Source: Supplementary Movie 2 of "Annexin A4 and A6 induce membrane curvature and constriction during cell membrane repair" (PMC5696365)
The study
The authors ask what the calcium- and phospholipid-binding proteins annexin A4 and A6 do in plasma membrane repair, using wounded human cells and artificial membranes.

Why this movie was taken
It tests annexin A4 on cell-free membranes with free edges, used as a stand-in for the edges of a membrane hole. Flat secondary bilayer patches (90% POPC, 10% POPS) lie on a continuous primary membrane on mica. The grey signal is DiD, a dye in the lipid; the protein is not shown separately. Left panel, "ANXA4": recombinant ANXA4-GFP. Right panel, "A4 TrimMut": a mutant with four positively charged residues changed to glutamate, designed to be deficient in trimer formation. Protein is added during the recording, with calcium present, at 22 °C. Epi-fluorescence time-lapse, 40x objective; the methods give 3-10 frames per second. The printed clock runs from 0 to 81.32 s; it is in the left panel and presumably applies to both. The left panel is blank in the last frame, presumably because its recording is shorter. Scale bars 50 µm.

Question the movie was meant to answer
Does the shape or extent of a membrane patch change after annexin A4 is added, where and how fast, and does the mutant differ?

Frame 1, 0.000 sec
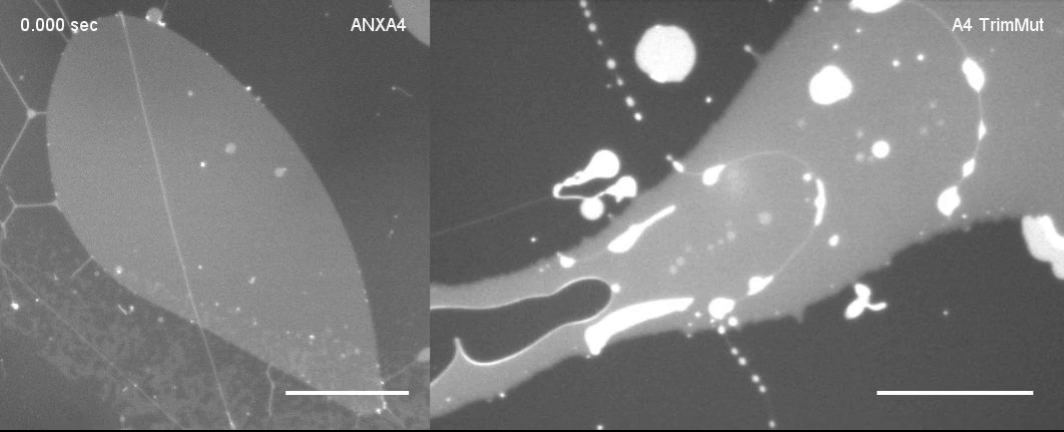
Each patch is a second lipid bilayer lying flat on a mica-supported one, and its border is a free edge, a cell-free stand-in for the rim of a plasma membrane hole. DiD reports lipid, so the patches look brighter than their surroundings because two bilayers are stacked there. The 10% POPS supplies negatively charged headgroups, which annexins bind through calcium bridges. In other work, membrane-bound annexin A4 assembles into trimers and can bend membranes. The experiment asks whether that binding can reshape a free edge, and whether weakening trimer formation prevents it.

For now the wild-type patch is flat and fully spread: its DiD signal is nearly even up to a smooth, leaf-shaped border with no thickened rim, so the edge shows no sign of folding or rolling. The line crossing it and the threads outside are probably lipid tubules or defects. The mutant's patch is also spread but more complex, carrying intensely bright lipid deposits, probably vesicles or multilayers, and a gap already lined by a bright rim. That rim is a baseline feature, so only later change there would count as a response. Neither panel shows whether protein has arrived, since only lipid is visible.

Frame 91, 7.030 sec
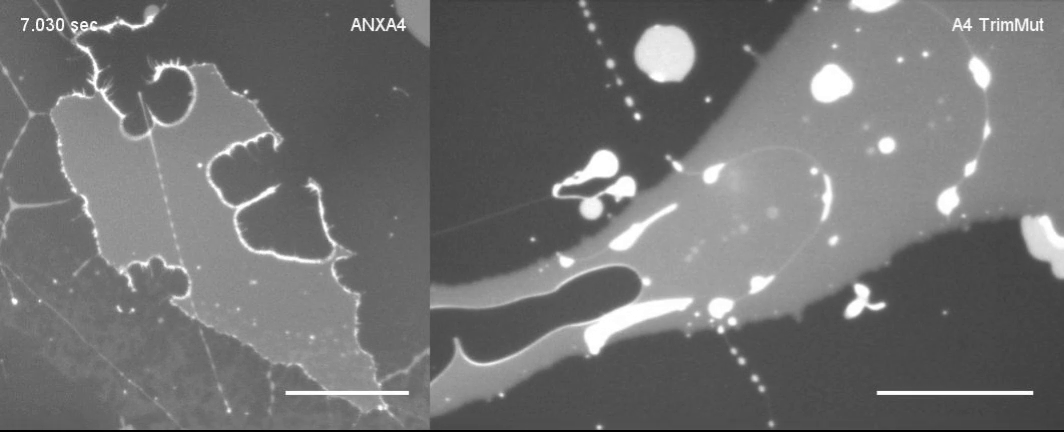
The wild-type patch is peeling back from its free edges, probably because calcium-bound annexin A4 is bending the membrane into rolls. For about 3 s the border stays smooth. The first dents appear at about 4 s, and by 4.7 s the edge is brighter and notched at several sites, though 96% of the sheet is still flat. The process then accelerates: fronts that begin at about 3-6 µm/s reach roughly 30 µm/s by 6.5-7 s, and about 40% of the flat sheet is gone by 7.0 s. Their thick, fringed DiD rims mean that lipid is being gathered at the edge, while the remaining patch stays flat and even. Edge stretches between bays lag, so rolling starts locally, as in other annexin A4 patches, where it begins at a few discrete points [PMC6037701]. The crossing line starts to bead at about 3.5 s, almost together with the first edge change, which suggests a tubule pearling as protein binds.

In the mutant, the outer borders stay spread, but the gap tip advances smoothly, about 10 µm in 7 s. Deposits in the sheet shift the same way by 2-3 µm, so the patch may be partly flowing. The advance starts with the recording, so it could be slow rolling or prior retraction; protein arrival is not visible.

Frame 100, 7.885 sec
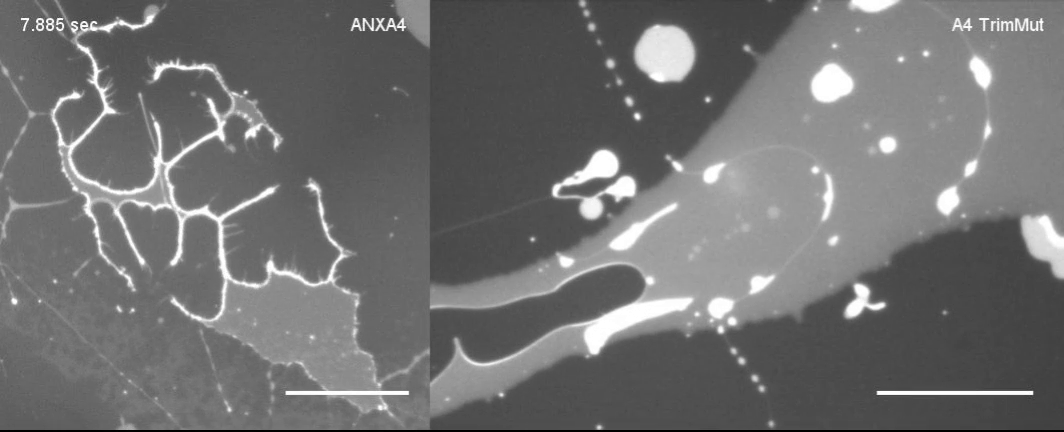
Wild-type annexin A4 now converts most of the remaining flat bilayer into rolls within a second, probably because membrane curvature imposed by the bound protein keeps driving each edge inward. The flat share of the patch falls from about 60% to about 20%. Bay fronts still move roughly 20-35 µm/s, about as fast as just before, so the conversion is quick because many fronts now advance at once. The newest, faintly rimmed fronts go fastest and older ones slow as their DiD rims thicken, as expected if a growing roll is stiffer or drags more against the primary bilayer.

Where fronts meet, their rims join into bright strands and the sheet between them disappears, so lipid is gathered rather than simply lost; in other annexin A4 patches the finished rolls hold the whole original patch signal [PMC6037701]. The strands then hold their positions, some keeping the original outline, which suggests anchoring to the membrane below. Rolling has now cut the last upper remnants off from the still-flat lower part. A plainly retracting edge could also thicken, but the many separate, branching fronts fit local rolling better.

The mutant's patch shows no clear change, though this interval is too short to resolve its slow gap advance.

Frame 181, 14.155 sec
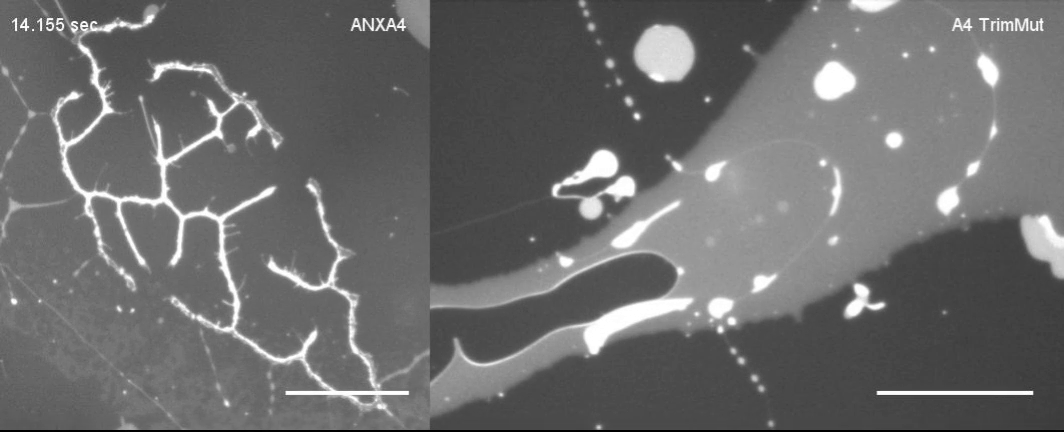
The wild-type patch finishes rolling up and becomes a static lipid network. The remaining lower sheet is consumed mainly by a front sweeping about 30 µm in the first second. A protruding roll stays behind as a free strand, so it is probably pinned to the primary bilayer. The last visible corner closes about 2.4 s into the interval, at 10.3 s. The strands then barely move for almost 4 s, although one free strand becomes lumpier. Rolling probably stops because no flat bilayer is left to feed it, while adhesion and perhaps annexin crosslinking hold the rolls in place.

The mutant's outer border remains spread, with no bays. Its gap tip keeps advancing steadily, about 12 µm at 1.7 µm/s, and carries along a small deposit ahead of it. Deposits deeper in the sheet move 3-4 µm and those near the margins not at all, so whole-patch sliding is not enough. The rim stays smooth and thin, so slow retraction with lipid flow fits better than wild-type-like rolling, though weak rolling remains possible.

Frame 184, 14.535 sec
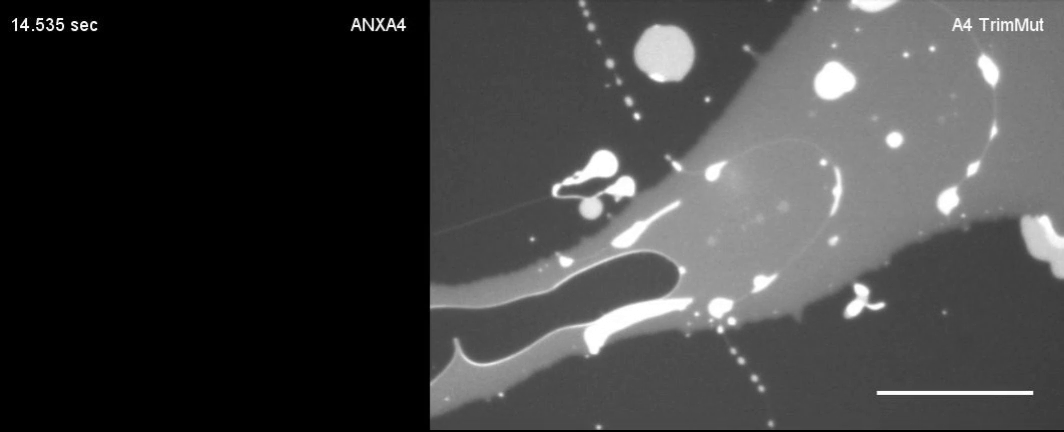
The wild-type recording ends here, so its blank panel says nothing about the membrane. The last observed state is the fully rolled lipid network, which had held for only about 4 s. Whether those rolls are stable for longer, or later break up or unroll, cannot be judged from this movie.

The mutant's patch does not visibly change in these 0.4 s: its outer border stays spread, the gap keeps its thin, smooth rim, and the lipid deposits hold their places. At 1-2 µm/s, the gap tip should move less than 1 µm, too little to separate from frame-to-frame variation, so this neither supports nor contradicts continued slow retraction.

By this clock time wild-type annexin A4 had consumed its whole patch, while the mutant's remains mostly flat. That fits a need for trimer formation in rolling, but late protein arrival or weaker membrane binding by the mutant could also explain it. The mutant's remaining minute or so is the better test of a merely delayed response.

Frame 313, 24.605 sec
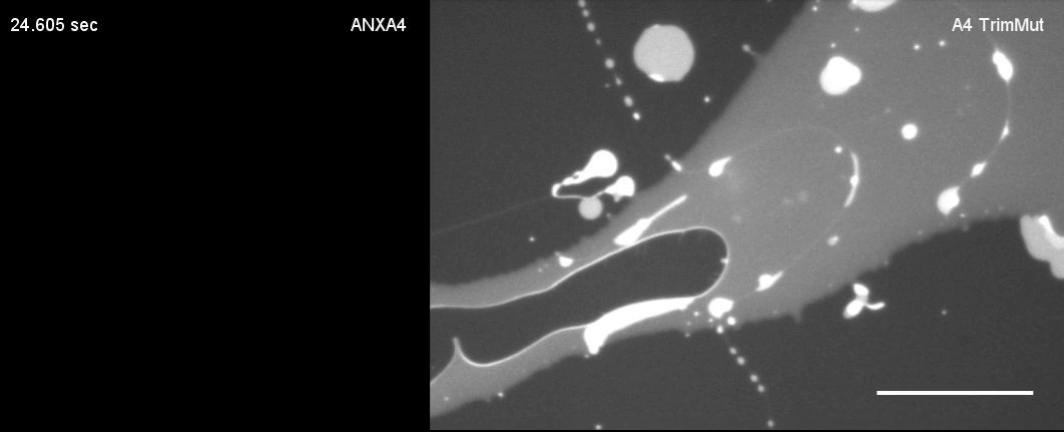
The mutant's patch is still not rolling up as the wild-type patch did; its gap keeps opening, mainly because the fluid bilayer ahead of it flows away. The tip advances about 17 µm in 10 s, near 1.7 µm/s with no burst, and the gap also widens on one side toward an elongated lipid deposit. Faint spots ahead of the tip and deposits farther in move 6-8 µm along the patch axis, while those near the outer border, and those outside the patch, barely move. This motion, graded from axis to margin, argues against stage drift or rigid sliding and strengthens the lipid-flow reading. Edge tension and adhesion could drive it, with the lipid probably moving beyond the field.

The rim carries its small deposit along and stays thin, unlike the wild-type rolls, although it holds somewhat more lipid than at the start. Faint, short threads now trail from the widening rim into the gap, perhaps lipid tethers left at pinning points, so weak rolling is not excluded. With the outer border still spread, a merely delayed wild-type-like response has not appeared by 24.6 s.

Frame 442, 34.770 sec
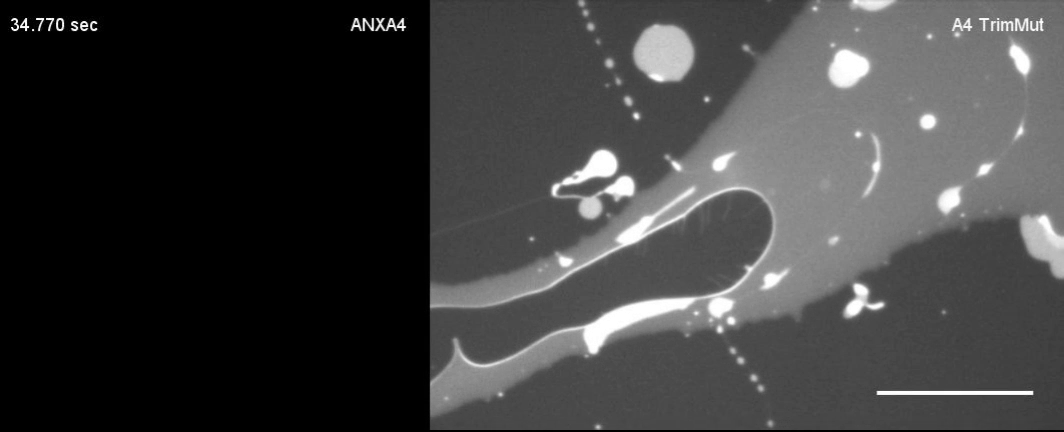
The mutant's gap is growing into a broad, rounded lobe, probably because edge tension keeps pulling back a fluid bilayer that remains flat. The tip advances about 18 µm at a steady 1.8 µm/s while the lobe widens from roughly 20 to 26 µm. Widening is mostly toward the elongated deposit; the opposite flank, beside deposits that barely move, holds still, as expected if it is pinned.

The rim brightens only slightly despite clearing nearly 600 square micrometres, so most of that lipid has not been rolled into it. Two faint spots ahead of the tip move about 10 µm and draw together until they look like one, while deposits farther in along the axis move 7-9 µm and those near the margin 0-2 µm. The bilayer is therefore flowing ahead of the edge and probably spreading sideways, sheared against slow margins. The rim's small deposit now lags on its flank, so the edge and its cargo do not move as one.

More threads trail into the gap, consistent with tethers at pinning points. The outer border is still spread, so delayed rolling remains absent at 34.8 s.

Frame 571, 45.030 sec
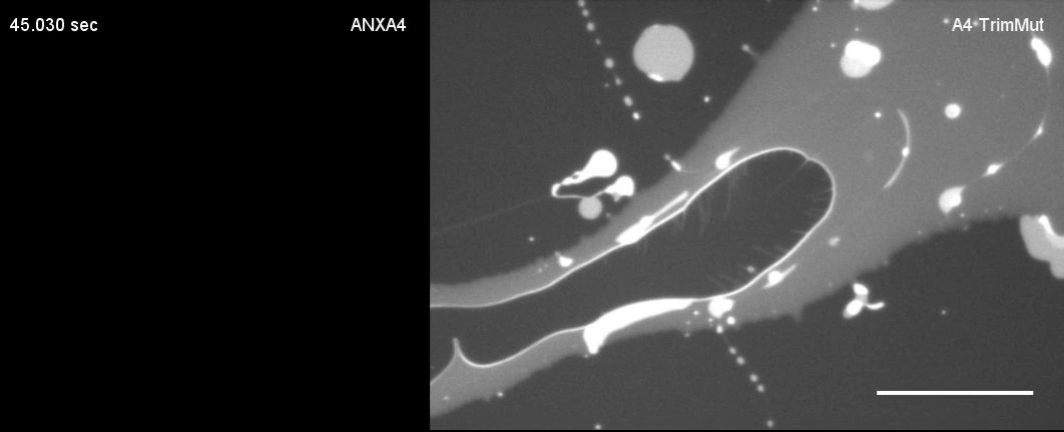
The mutant's gap opens somewhat faster while the patch stays flat and its outer border stays spread without bays, so edge-driven lipid flow still fits better than wild-type-like rolling. The tip advances about 23 µm, roughly 2.2 µm/s against 1.8 before, rising gradually without a burst. A faint spot ahead of it moves about 18-20 µm, deposits farther in 8-11 µm, and those near the lower outer border hardly at all. The interior sheet therefore flows faster too, still sheared against slow margins.

The edge is meeting pinning points. From about 38 s a dent forms in the advancing rim with a thread trailing behind it, as if one site is held back and pulled into a tether, and more short threads line the front by 45 s. The small deposit once carried by the rim is left stationary inside the gap, probably stuck to the primary bilayer. The threads recall the wild-type fringes, and the rim holds about a quarter more lipid per length than at 35 s, so weak, slow rolling probably contributes.

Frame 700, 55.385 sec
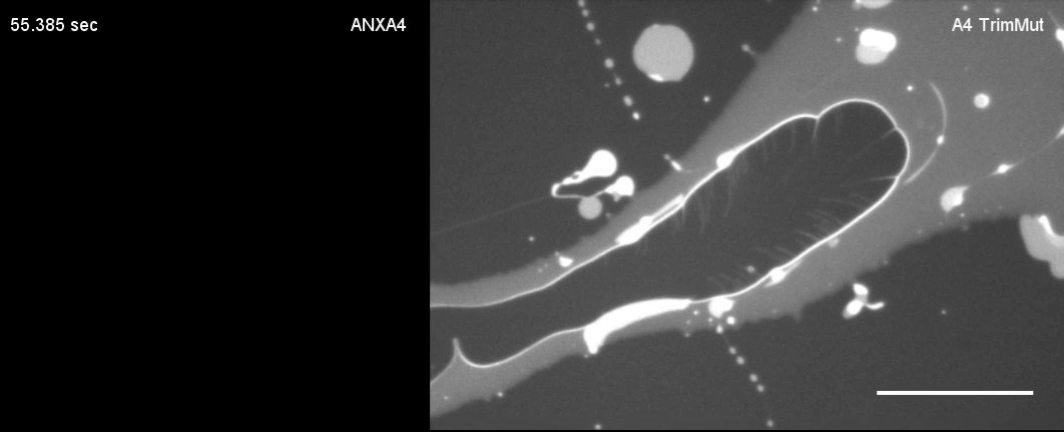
The mutant's patch still retracts from its gap, but the edge now behaves more like a weakly rolling one. The tip advances about 27 µm, near 2.7 µm/s with gradual acceleration. Its rim splits into shallow lobes separated by cusps: the earlier dent deepens, two more form from about 50 s, and threads trail from them, probably where pinning holds the edge back.

The sheet ahead still flows away, but more slowly than the edge: a small spot moves about 14 µm, the curved lipid thread 12 µm and the round deposit 10 µm, while those near the lower margin stay almost still. The edge nearly reaches the curved thread. A bilayer tolerates only a few percent compression, so the lipid between them must flow sideways or enter the rim. The rim does gain: relative to the flat sheet, its lipid per length rises by about two thirds, and that gain accounts for very roughly 40% of the sheet cleared. Limited rolling, or other lipid pile-up at the edge, is therefore likely, though far slower than wild type, and the outer border remains spread.

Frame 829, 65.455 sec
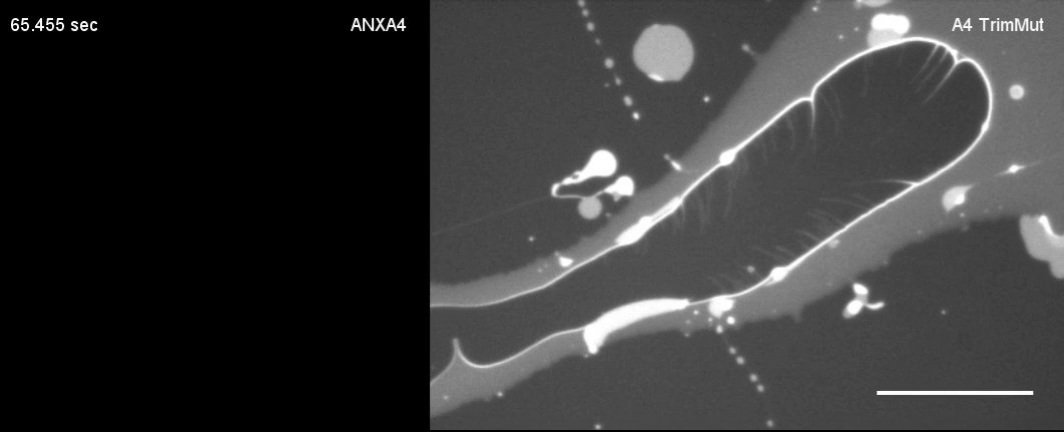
The mutant's patch is now rolling, or at least gathering lipid, at its gap edge while the sheet beyond stays flat. The tip advances about 32 µm, but not evenly: it speeds up to nearly 4 µm/s at 62-63 s, then drops to about 1.8 µm/s by 65.5 s. The round deposit ahead moves steadily, about 12 µm in all, and the large deposit near the lower margin stays put.

The edge therefore overtakes structures in the sheet. It swallows the curved thread progressively from its lower end, takes up that thread's bright bead at about 62 s and carries it along, then reaches the small spot nearby. A passively retracting edge should push fluid lipid ahead of it, so this capture favours membrane entering the rim, which gains lipid equal to roughly a third of the area cleared. The sudden slowing comes as the last of the curved thread, part of a faint outline in the sheet, is absorbed; the membrane beyond it may adhere more strongly or resist rolling more, though that is a guess.

Lobes enlarge between slower cusps, and several new parallel threads trail from the upper front, consistent with pinning and tethering. The outer border remains spread, so the response is still far slower and more local than wild type.

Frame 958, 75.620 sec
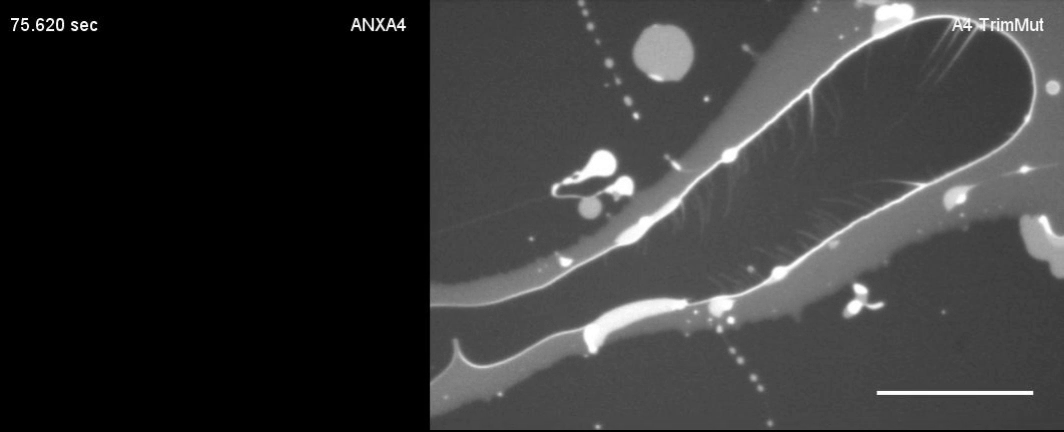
The mutant's gap keeps opening, but more slowly and smoothly, and flow of the fluid bilayer again dominates. The tip advances about 15 µm at a steady 1.5 µm/s, half its earlier average. The round deposit ahead moves nearly as far, about 11 µm, so the edge gains little on it; the elongated spot nearer the margin moves only 3-4 µm, as expected if that side is held by drag or pinning.

Lipid uptake by the edge has nearly stopped. The rim thins around the advancing lobe, but along the upper flank it stays bright, and its total lipid barely changes while about 1,000 square micrometres are cleared. Lipid already gathered there is probably kept and spread along a longer edge, not returned to the sheet, whereas a growing roll should thicken. The upper cusps also flatten by about 70-72 s, merging the lobes into one arc and leaving faint threads behind, which suggests pinning points let go. Weak rolling has therefore paused or become too slow to see. The outer border remains spread.

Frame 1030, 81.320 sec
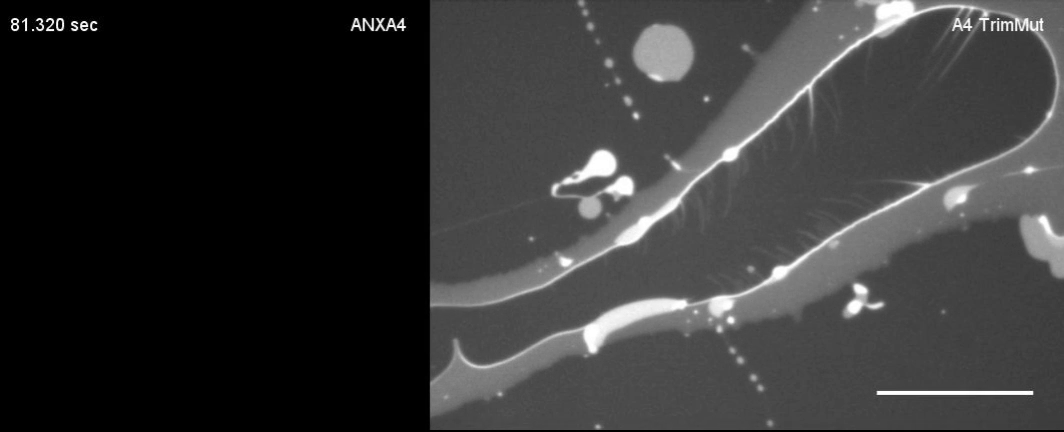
The mutant's gap is still opening at the end of the recording, and flow of the flat, fluid bilayer remains the better explanation for this stretch. The tip advances about 8 µm at a steady 1.4 µm/s. The round deposit ahead moves almost equally until it leaves the field, while the elongated spot nearer the margin moves 1-2 µm and the larger deposit beside the lower flank stays put, so the sheet is still sheared against held margins. The rim carries its bead along but stays thin around the lobe, giving no sign of a growing roll there; the upper flank keeps the brighter rim it already had. A few short threads at the upper edge and lower flank suggest continued local pinning.

Over 81 s the mutant's gap retracts from one edge, with part of the lipid gathered in its rim, while its outer border stays spread; wild-type annexin A4 rolled its whole patch by about 10 s. This supports trimer formation as important for fast rolling, and the same group describes the mutant's rolling as strongly reduced, not absent [PMC6037701]. Weaker membrane binding, different patch geometry and unseen protein arrival remain alternatives. Because the gap was already opening at the start, its retraction may not be annexin-driven.

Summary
Each patch is a fluid bilayer with free edges, held flat by adhesion to the membrane below. Calcium should let annexin bind its POPS; bound wild-type protein then probably curves the edge into rolls. The wild-type patch stayed flat for about 3 s, dented from about 4 s, and had lost some 40% of its flat area by 7 s, when fronts were moving at about 30 µm/s. By 7.9 s only about 20% was flat, and by 10.3 s no flat sheet was visible: its lipid had gathered into bright branched strands, which barely moved until recording ended near 14 s.

The mutant's patch had a gap from the start. Its tip advanced roughly 165 µm in 81 s: about 1.5-1.8 µm/s at first, nearly 4 µm/s at 62-63 s, then abruptly back to about 1.5 µm/s. The sheet ahead flowed away throughout, so edge-driven retraction and lipid flow explain most of the opening. The rim also collected lipid, slowly at first and mainly between 45 and 65 s, when its gain matched very roughly 40% of the cleared area; it then kept that lipid. This fits weak, slow rolling added to flow. The outer border stayed spread.

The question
Partly answered. The wild-type patch clearly changes shape and extent: it is flat at 0 s, retreats inward from several places along its free edge between about 4 and 10 s, and is a strand network at 14.155 s. The mutant clearly behaves differently: its outer border is still spread at 14.155, 34.770, 55.385 and 81.320 s, while one existing gap opens slowly and its rim gathers some lipid. It is not inert, in line with a later description of its rolling as strongly reduced [PMC6037701]. The contrast supports a need for trimer formation in fast rolling, but does not prove it. There is one patch of each, with different geometry; protein arrival and binding are unseen, and protein can take 1-3 min to reach such patches [PMC6037701], so clock 0 need not be the time of addition. No protein-free control shows whether the gap would open anyway.

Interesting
1. The mutant's gap edge accelerates, then more than halves its speed within about 3 s at 63-66 s, as it absorbs the last of a curved lipid thread. That thread is part of a faint closed outline seen in the sheet from the start. The region inside may adhere less or roll more easily. The speed drop is clear; the cause is a guess. Mapping thickness and adhesion across such outlines by AFM before adding mutant, wild-type protein or buffer would test it.

2. Fine threads trail behind the mutant's gap, and short side branches fringe wild-type rolls. Both could be tethers drawn from pinning points to the primary bilayer; in other stacked bilayers, threads remain at pinning sites where the upper one ruptures [PMC5102442]. I am moderately confident for the mutant, less for the wild type. Labelling the two bilayers with different dyes, with high-resolution or AFM imaging, would show what they join.

3. The line crossing the wild-type patch begins to bead at about 3.5 s, just as the edge first changes and before the sheet around it moves. Annexin may destabilise an existing lipid tubule, making it pearl, which would mark protein arrival. Confidence is moderate to low: a row of beads beside the mutant's patch is already present at clock 0, so beading need not require wild-type protein. Adding protein to isolated tubules while imaging ANXA4-GFP, with and without calcium, would test it.

